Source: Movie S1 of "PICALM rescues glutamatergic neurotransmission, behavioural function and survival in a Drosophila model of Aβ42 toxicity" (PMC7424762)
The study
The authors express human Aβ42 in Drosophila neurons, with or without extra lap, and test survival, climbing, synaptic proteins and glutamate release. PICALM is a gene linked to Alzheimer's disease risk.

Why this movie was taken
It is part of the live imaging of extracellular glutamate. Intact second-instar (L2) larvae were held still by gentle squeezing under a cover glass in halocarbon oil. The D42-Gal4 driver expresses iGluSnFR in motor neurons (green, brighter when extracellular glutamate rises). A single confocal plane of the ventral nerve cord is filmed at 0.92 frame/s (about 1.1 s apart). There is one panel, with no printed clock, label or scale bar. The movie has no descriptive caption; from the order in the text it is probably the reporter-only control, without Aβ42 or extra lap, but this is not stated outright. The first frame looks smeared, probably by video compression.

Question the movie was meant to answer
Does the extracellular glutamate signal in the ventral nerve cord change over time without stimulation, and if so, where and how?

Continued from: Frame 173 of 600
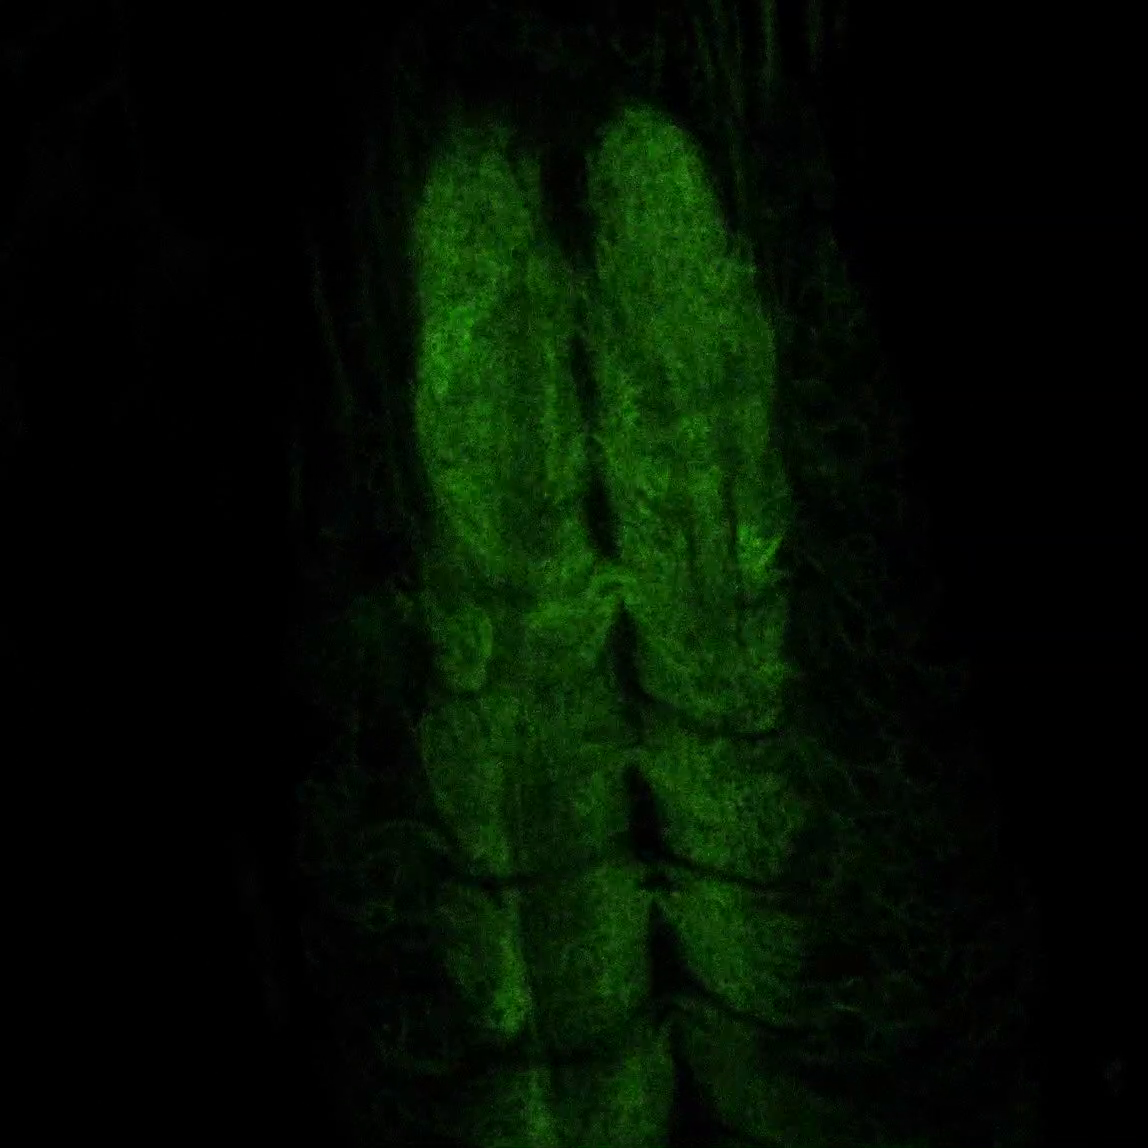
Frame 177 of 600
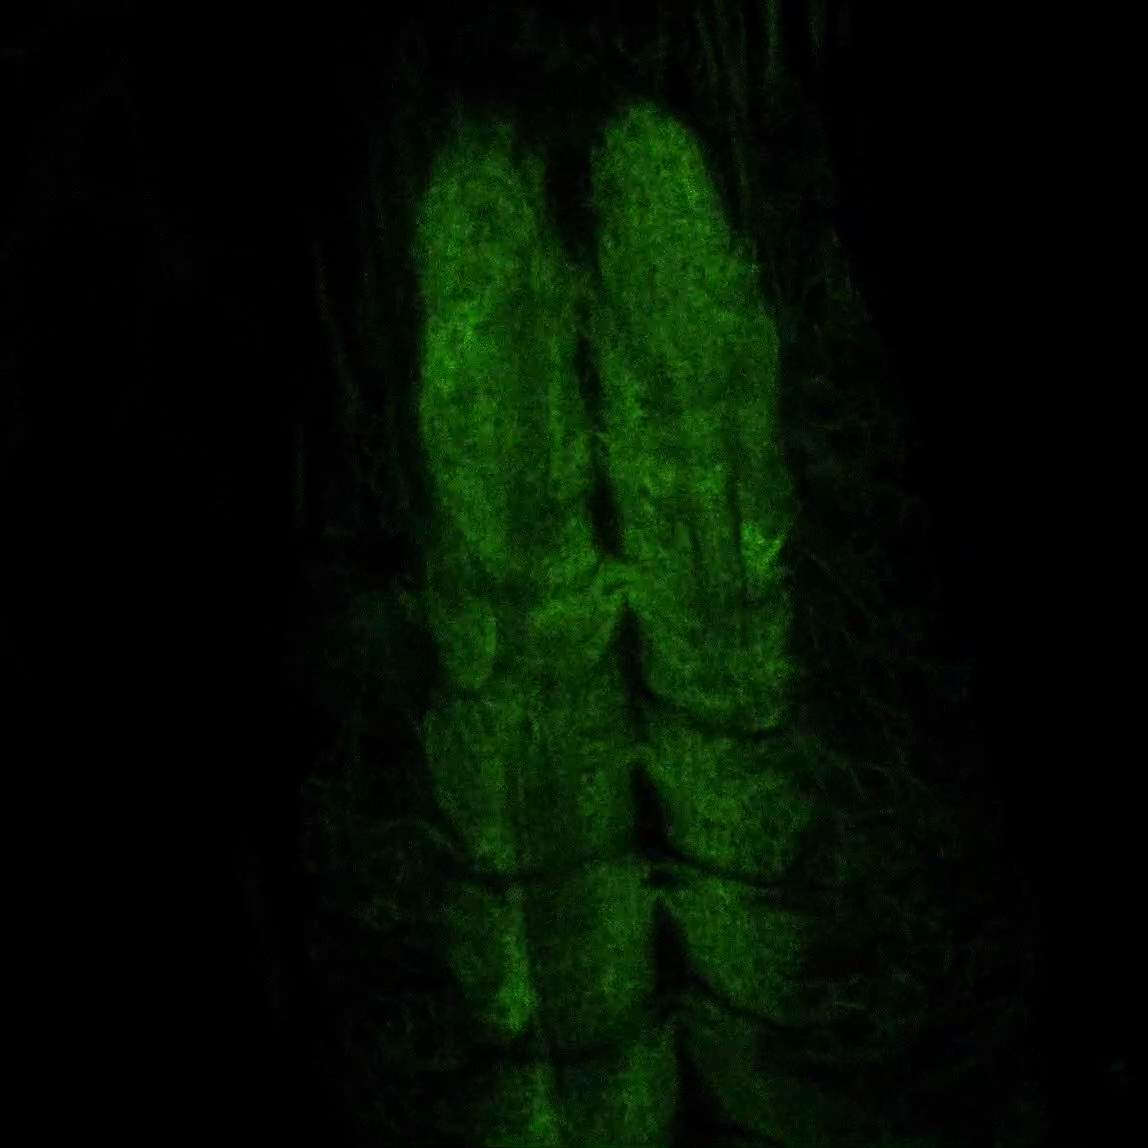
The weak glutamate rise at the rounded end fades over these 4 s or so, and the cord recoils. The lateral edge and the strips beside the midline lose most of their extra brightness on both sides, and no rise follows in the segments beyond the arch, so this burst, like the first, stays local. Release has probably stopped and glial uptake is clearing the transmitter, though some of the loss could come from membrane leaving the focal plane as the tissue moves.

The return movement speeds up over these seconds and carries the whole cord sideways by about 2% of a neuropil's width, slightly past its starting position. The far segments move as much as the rounded end, or a little more, so the tissue is carried bodily rather than tilted. A burst of glutamate, a displacement and a recoil, all within a few seconds and for the second time, fit a brief body-wall contraction driven by the cord and then relaxing, although the muscles themselves are out of view.

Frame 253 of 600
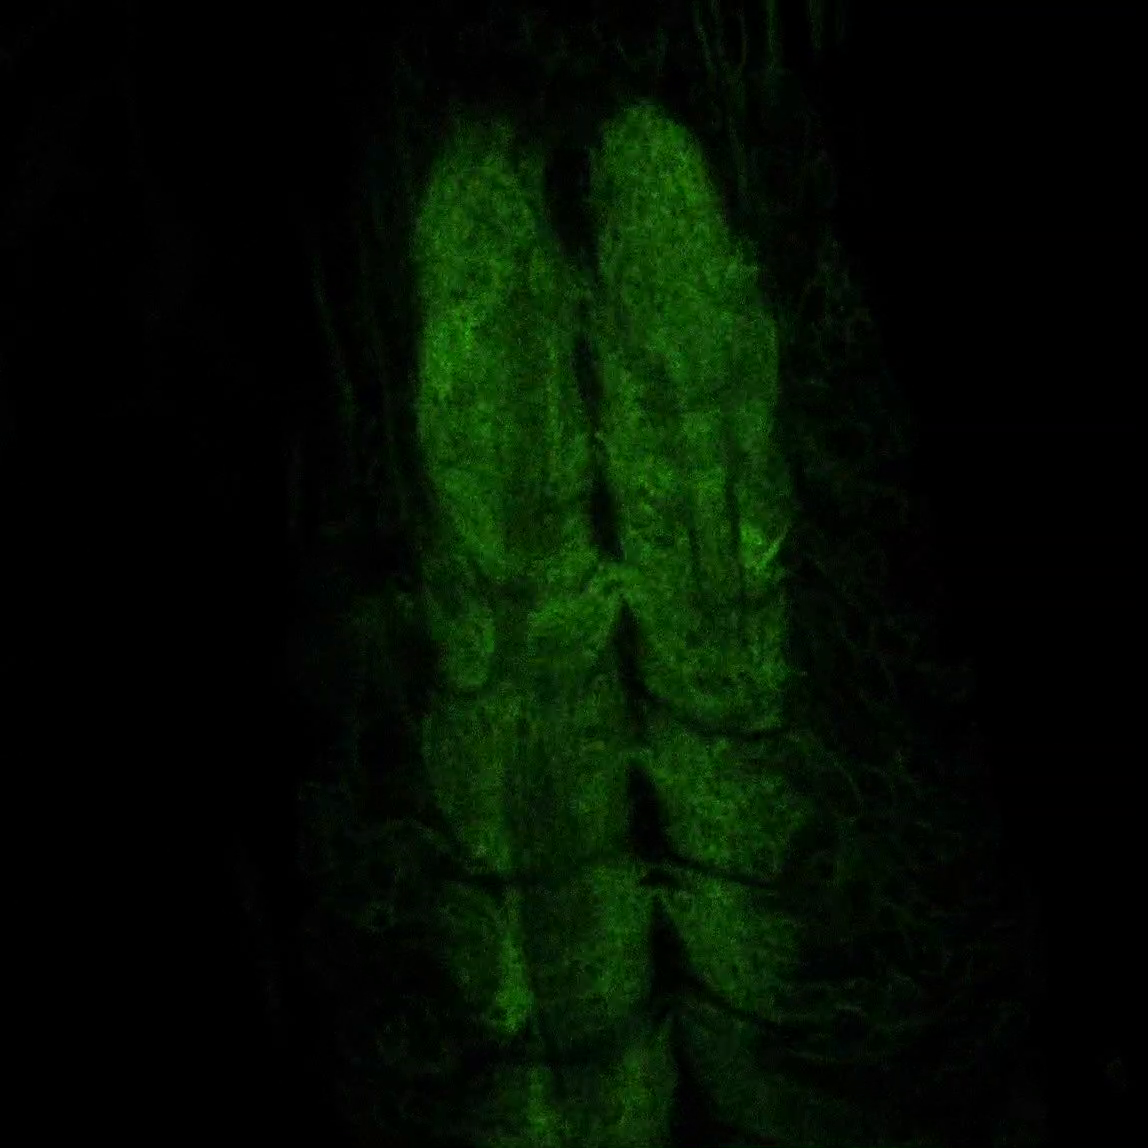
The motor-neuron membranes report no further glutamate event over these 83 s or so. The last trace of the second burst disappears in the first few seconds, and after that no segment rises and no front travels along the cord at a frame rate that would show either. In other work, iGluSnFR binds glutamate with micromolar affinity, so if uptake keeps resting levels well below that, most sensor here is probably unbound. The steady pattern would then mainly map membrane density, and small changes in resting glutamate would barely register.

The cord overshoots slightly for several seconds, then creeps back over the following minute, as expected of tissue relaxing after a pull. The segments beyond the arch end up a little more displaced than the rounded end, so this is not purely a swing of that end. The lateral arbor patch persists and a thin process at its edge sharpens, while the small lobe opposite keeps a soft outline. Slow drift in position and depth explains this better than changing release.

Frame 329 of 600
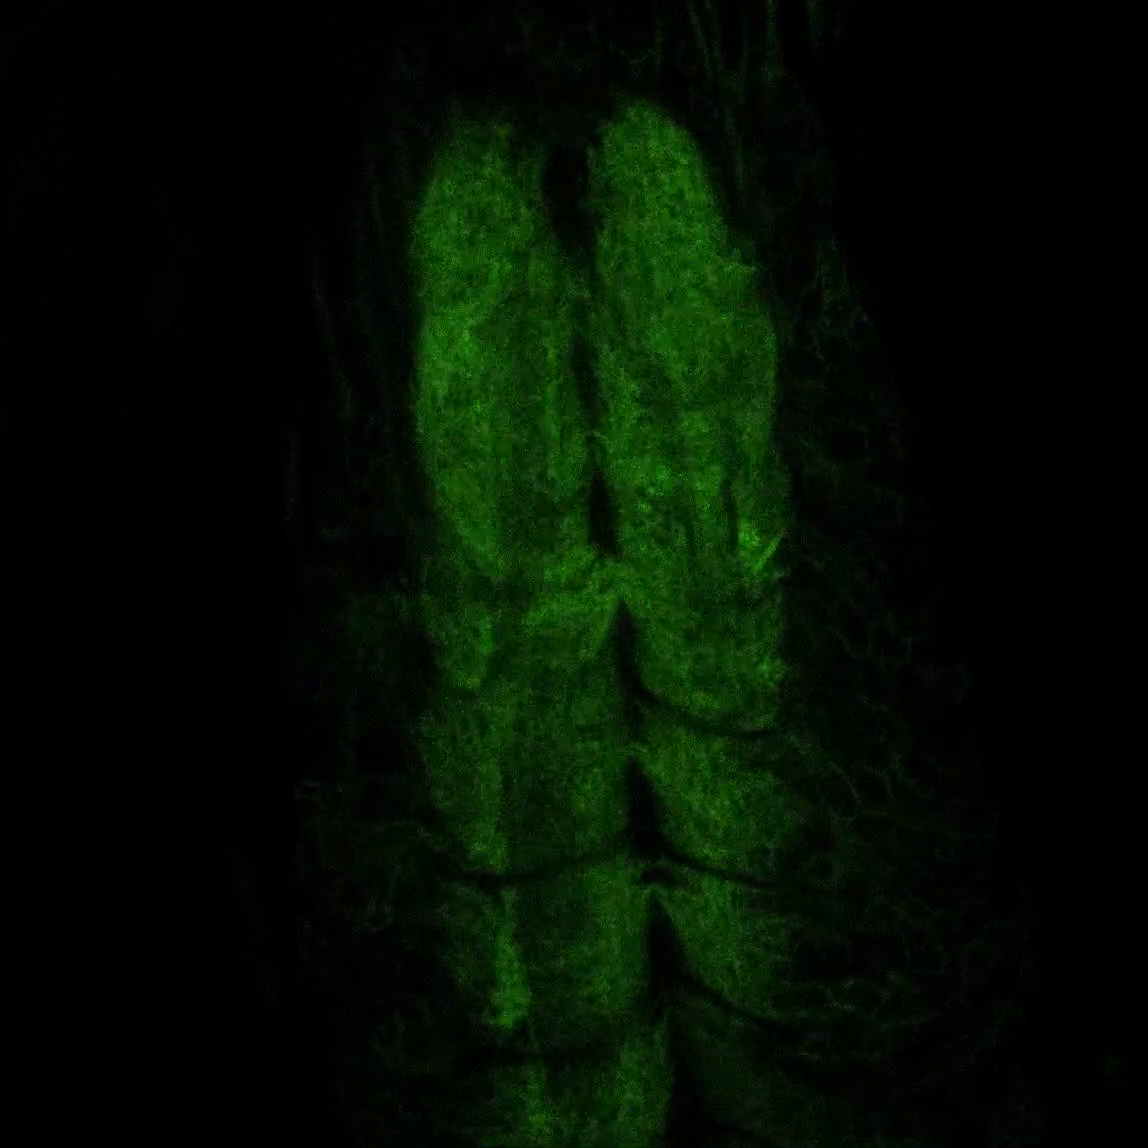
The motor-neuron membranes still report no glutamate event over these 83 s or so: no segment brightens ahead of its neighbours, neither neuropil rises as a whole, and no brief front passes. The motor circuits therefore remain quiet at the population level for a second long stretch, with release and uptake roughly balanced.

The cord creeps sideways very slightly, most in the far segments. Near 334 s it makes one small lengthwise jolt toward the rounded end, by about 1-2% of a neuropil's width, and then eases back. No glutamate rise accompanies it, so gut movement or passive slippage can probably shift the cord without the motor circuits being recruited. The depth sampled probably shifts too. The small lateral lobe and the neuropil edge in the segment beyond it lose contrast, and the dark lengthwise tracts on the opposite side blur, while the rings of cell-body membrane in the cortex on that opposite side become easier to see. Cell bodies gaining clarity as neuropil margins fade fits a slight tilt or depth change better than glutamate clearance. The lateral arbor patch persists, as expected of stable dendrites.

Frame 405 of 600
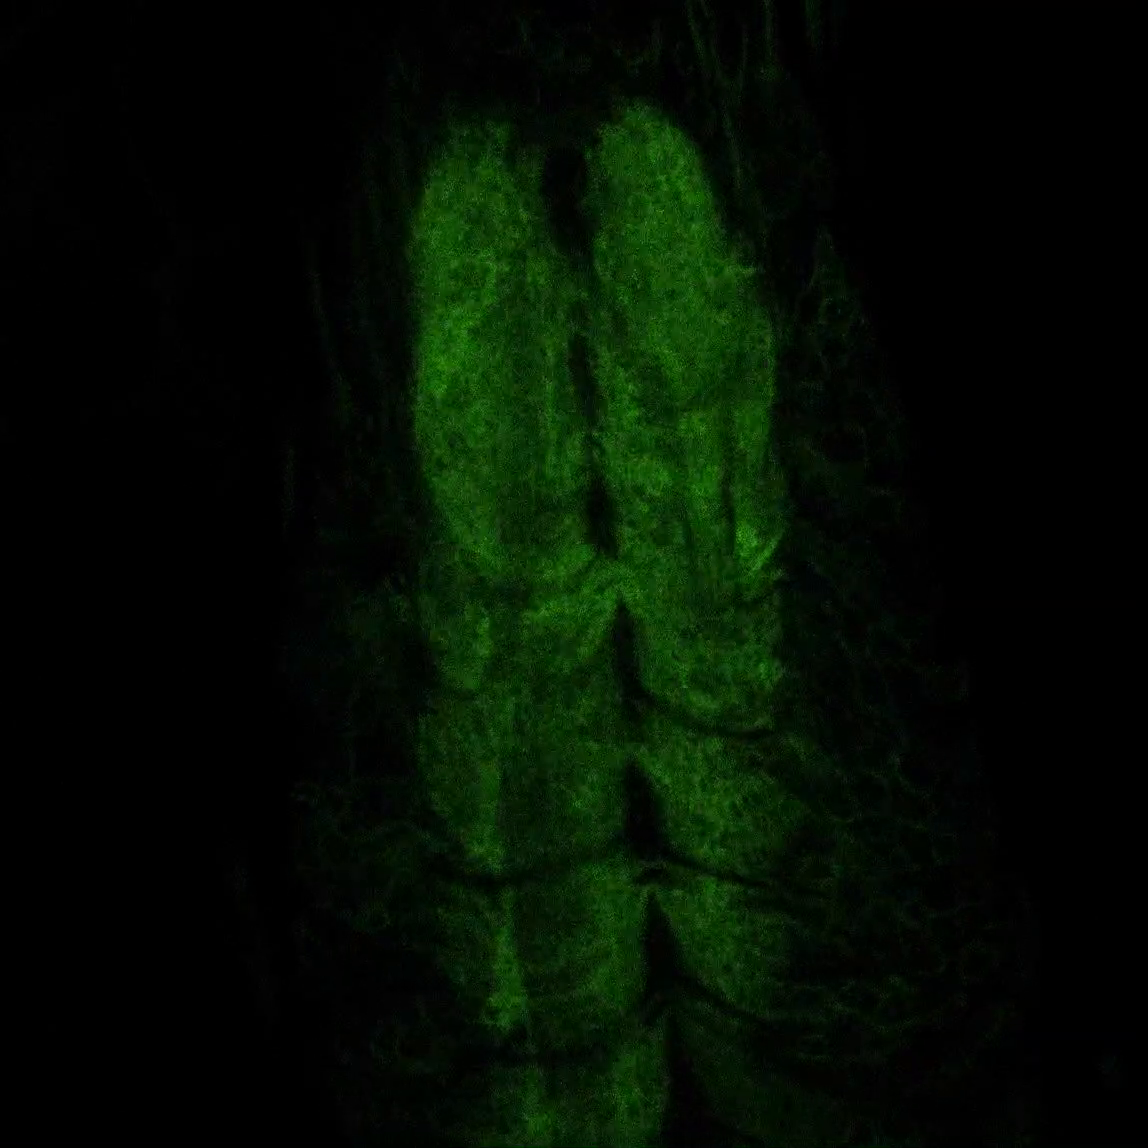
A wave of glutamate passes along the motor-neuron membranes, starting at the rounded, probably posterior, end. From about 396 s both sides of that end brighten together, by 3-8%, most strongly in lateral patches and in strips beside the midline. The tip peaks first, the neuropil on the near side of the arch 2-3 s later, the first segment beyond the arch, up by 4-5%, after about 6 s, and the next, up by about 3%, after about 8 s. The farthest segments in view barely respond. Simple sensor lag cannot explain such an orderly delay, so successive segments probably release in turn, as in a forward crawling wave. In the isolated larval cord forward calcium waves last about 11 s, against about 1 s for crawling contractions (PMC4637366); this event is likewise slow.

The signal falls over 10-15 s and is back at baseline by about 417 s. That is far slower than iGluSnFR releases glutamate, so release probably outlasts the front while uptake clears it. The cord hardly moves sideways but shifts very slightly away from the rounded end and returns, perhaps pulled by muscle. By the end, a dark curved cleft sharpens within one lobe as nearby texture softens, so the sampled depth still varies.

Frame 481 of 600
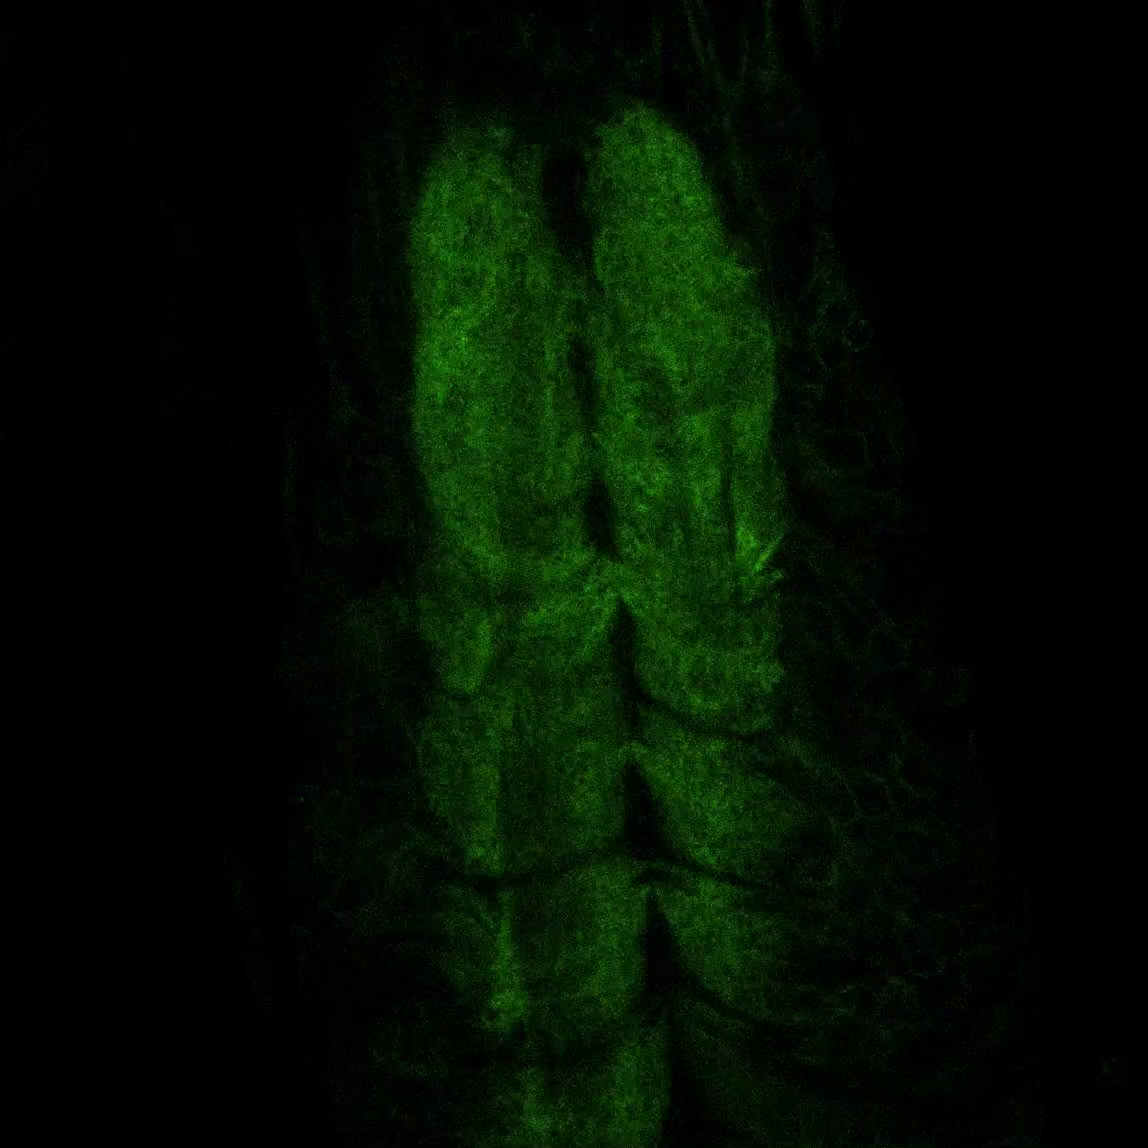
The motor-neuron membranes stay near their resting glutamate signal over these 83 s or so, and the wave from the rounded, probably posterior, end does not recur. Both sides there keep a similar signal, no segment brightens ahead of its neighbours, and no short front appears at a frame rate that resolved the last one clearly. Uptake has left no lasting rise from that wave. Bursts separated by minutes of quiet suit occasional, spontaneous activity of the motor circuits rather than a continuous rhythm.

The cord is almost still: the midline arch, clefts and lateral arbor patch, with the thin process beside it, hold their positions, so little muscle pull seems to reach it. The grain that appears across all segments at the end is probably a compression refresh, because synchronous release at scattered synapses would not be expected to speckle every region alike in this way.

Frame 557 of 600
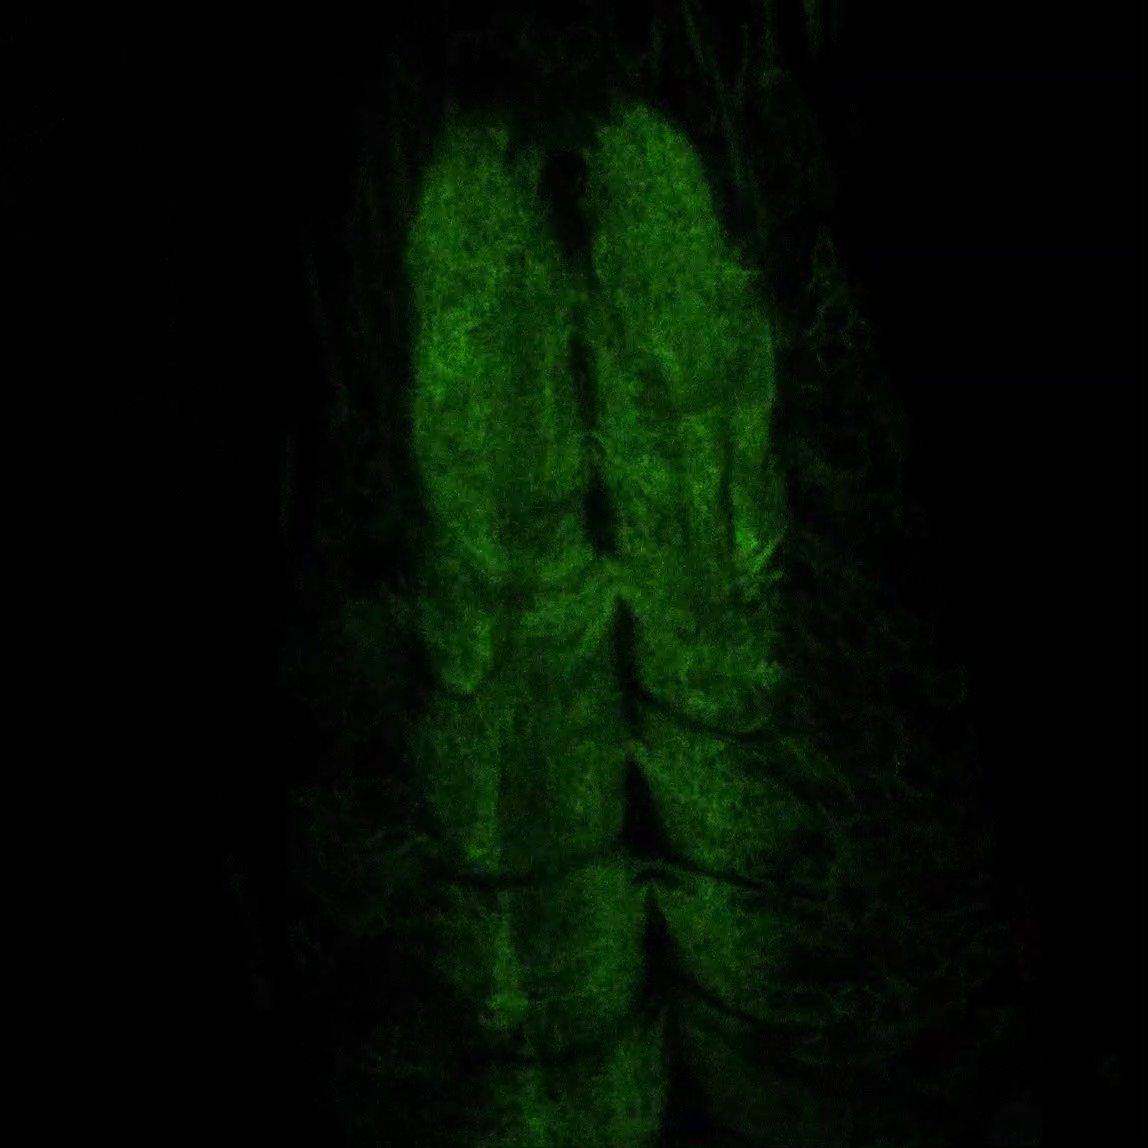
The motor-neuron membranes again report no clear glutamate event over these 83 s or so: no segment rises ahead of its neighbours, and the two-sided brightening at the rounded, probably posterior, end does not return, even briefly. One lateral margin of that end stands out a little more against the neuropil beside it at times, but this is about 1%, has no matching rise on the other side and does not spread. Weak local release there is possible but unproven.

The cord stays almost still apart from a one-second sideways twitch and, later, a small lengthwise jolt toward the rounded end, each about 1% of a neuropil's width and neither accompanied by a glutamate rise. Gut movement or passive slippage is a likelier cause than a motor burst. The midline arch and lateral arbor patch keep their places. A thin labelled bridge across the midline nearer the rounded end, probably crossing dendrites, and a transverse cleft in the farthest segments become easier to see. Part of this is sharper compression, but a slight depth drift probably contributes. Resting glutamate therefore still seems balanced by uptake.

